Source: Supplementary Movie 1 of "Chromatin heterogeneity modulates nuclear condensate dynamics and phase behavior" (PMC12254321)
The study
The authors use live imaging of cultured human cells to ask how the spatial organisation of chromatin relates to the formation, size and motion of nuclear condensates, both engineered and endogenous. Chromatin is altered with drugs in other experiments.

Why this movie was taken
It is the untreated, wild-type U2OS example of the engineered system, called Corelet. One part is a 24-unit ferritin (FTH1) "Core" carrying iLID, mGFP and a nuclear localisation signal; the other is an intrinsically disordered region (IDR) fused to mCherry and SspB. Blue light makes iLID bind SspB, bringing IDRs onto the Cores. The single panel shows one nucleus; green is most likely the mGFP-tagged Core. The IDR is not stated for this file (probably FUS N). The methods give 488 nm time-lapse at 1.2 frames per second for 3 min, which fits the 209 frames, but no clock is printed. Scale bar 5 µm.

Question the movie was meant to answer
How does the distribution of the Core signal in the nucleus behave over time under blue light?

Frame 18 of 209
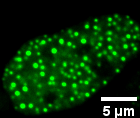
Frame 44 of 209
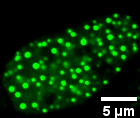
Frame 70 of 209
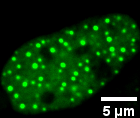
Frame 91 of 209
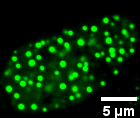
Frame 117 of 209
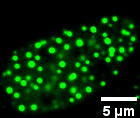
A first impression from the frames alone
Condensates partly dissolve in one frame step and regrow mostly near their old positions. Frames: at frame 70 mGFP between droplets jumps, many faint foci vanish and the larger droplets shrink but survive. Within about three frames the nucleoplasm empties again and most droplets regrow close to where they were. The background mentions no light interruption. Knowledge: iLID-SspB release in the dark takes tens of seconds, so an unrecorded dark gap is the simplest cause. Inference: surviving remnants act as seeds that catch the returning Cores before new nuclei can form. Local chromatin cavities left behind by droplets could also favour the same sites.

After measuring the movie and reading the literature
Brief recording gap probably shrinks light-made droplets
In the one nucleus filmed, light-made droplets shrink abruptly about a minute in and regrow within a few seconds, most likely because the blue light was briefly off where two recordings were joined.

The deciding test cannot be run here: there are no timestamps or laser log, and there is one event in one nucleus. The event itself is plain; its cause is inferred.

Corelet droplets last only while blue light keeps iLID bound to SspB, and the same 488 nm light images them. Between frames 69 and 70 the nucleoplasm brightens by 33 standard deviations, bright droplets lose about 40% of their thresholded area, and nucleoli reappear as dark holes. About one third of the signal lost from the nucleoplasm since frame 1 returns, if the display is linear, and the excess decays over about 1.1 s. Apart from light onset, no other step in 209 frames resembles it. Droplets dim while nucleoplasm brightens, so this is redistribution of Core; a display change is excluded and a focus jump alone is unlikely.

Droplets also move further across the step than in any undisturbed window (0/186 one-frame, 0/176 six-frame windows). I infer missing time of roughly 12-35 s; shrinkage may inflate that. Drift is weaker evidence: ordinary at one step, and matched by 3/176 six-frame windows. The Methods say the first 1-min movie is discarded and the last 2-min movie analysed, and the event splits the file 69:140, or 1:2.03. The likeliest cause is a short unlit pause where two acquisitions were joined (about 75%; about 90% for any dark interval).

The paper's averages do not settle whether other cells show it. Control number dips slightly near 59 s in Fig. 2i and the first points of 2k are low, but mean diameter in 2j does not fall, as it does in this movie. Figs 3-4 and Supp. Figs 10-11 do not show the join.

Seeding is supported only as continuity. Of 103 foci, 95 keep a remnant and 98% of those are bright at frame 75; they shrank and regrew without needing to nucleate again. Position is kept less well than in undisturbed windows (77% against 89-93%), as extra time would give. The faint-focus count depends on threshold. Eight sites went blank; four brightened again, against 45/215 random blank sites (p=0.07), which neither shows nor excludes a cavity effect.

The nearest paper opened, PMC8924372, already reports Corelet dissolution when blue light stops. What remains is an acquisition detail: this movie is probably not one unbroken exposure. The MSD analysis, using the last 2 min, would avoid the join. Nothing new about chromatin follows.

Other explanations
Laser dropout inside one continuous acquisition (part of the 90%, about 15%): same biology; the 69:140 split favours a join; timestamps would decide. Untested.
Focus jump as sole cause, about 5%: against, nucleolar holes return, droplets keep positions, relaxation over about 1 s. For, foci change in number and large displacement could include refocus; a small refocus at restart is not excluded (no z data).
Display rescale, <1%: droplets dim while nucleoplasm brightens.
Spontaneous dissolution under constant light, about 3%: displacement beyond 0/186 and 0/176 controls suggests missing time, though dissolution itself could move centroids.
Chromatin cavity recalling a fully dissolved droplet: cannot be judged. 4/8 blank sites bright at frame 75 against 45/215 random blank sites, Fisher p=0.07; this leans towards recall or unseen remnants, so it is not evidence against. Detector-missed foci return no more often than in undisturbed windows (11/29 against 24/57).

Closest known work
PMC8924372 (opened in passages): nearest. Corelets in HEK293A cells; 'As soon as blue light illumination was stopped, droplets dissolved'. Same mechanism; differs in being a deliberate, full light-off with another IDR. What is left here is partial dissolution with most remnants kept, an expected intermediate.
PMC11163288 (opened in passages): cytoplasmic p62 Corelets through repeated on/off cycles; no re-formation-site analysis in the passages read.
PMC12254321 (opened in passages): source; does not report the event.
PMC6724719 and PMC6023754 (recalled ids, not in the open collection): leads only.
PMC8613291 (search hit, not opened): chromatin slows nucleolar coalescence in simulation.

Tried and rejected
Fixed dilute mask: contaminated by droplets after about frame 130, so a per-frame mask was added. First centroids were pixel-locked and were replaced. A list of 14 'lost' foci included bright droplets that had moved or merged, so its 2-4/14 returns (about chance) are not used against cavities. Earlier gap estimate of 10-25 s was dropped: pre- and post-event mobility differ about two-fold. Drift as evidence for missing time: weak (133/186 at one step, 3/176 at six). Fig. 2 averages as a repeat of the event: rejected as only suggestive, since 2j shows no fall. Return of missed foci: no above detector flicker. Literature searches found no report of this event.

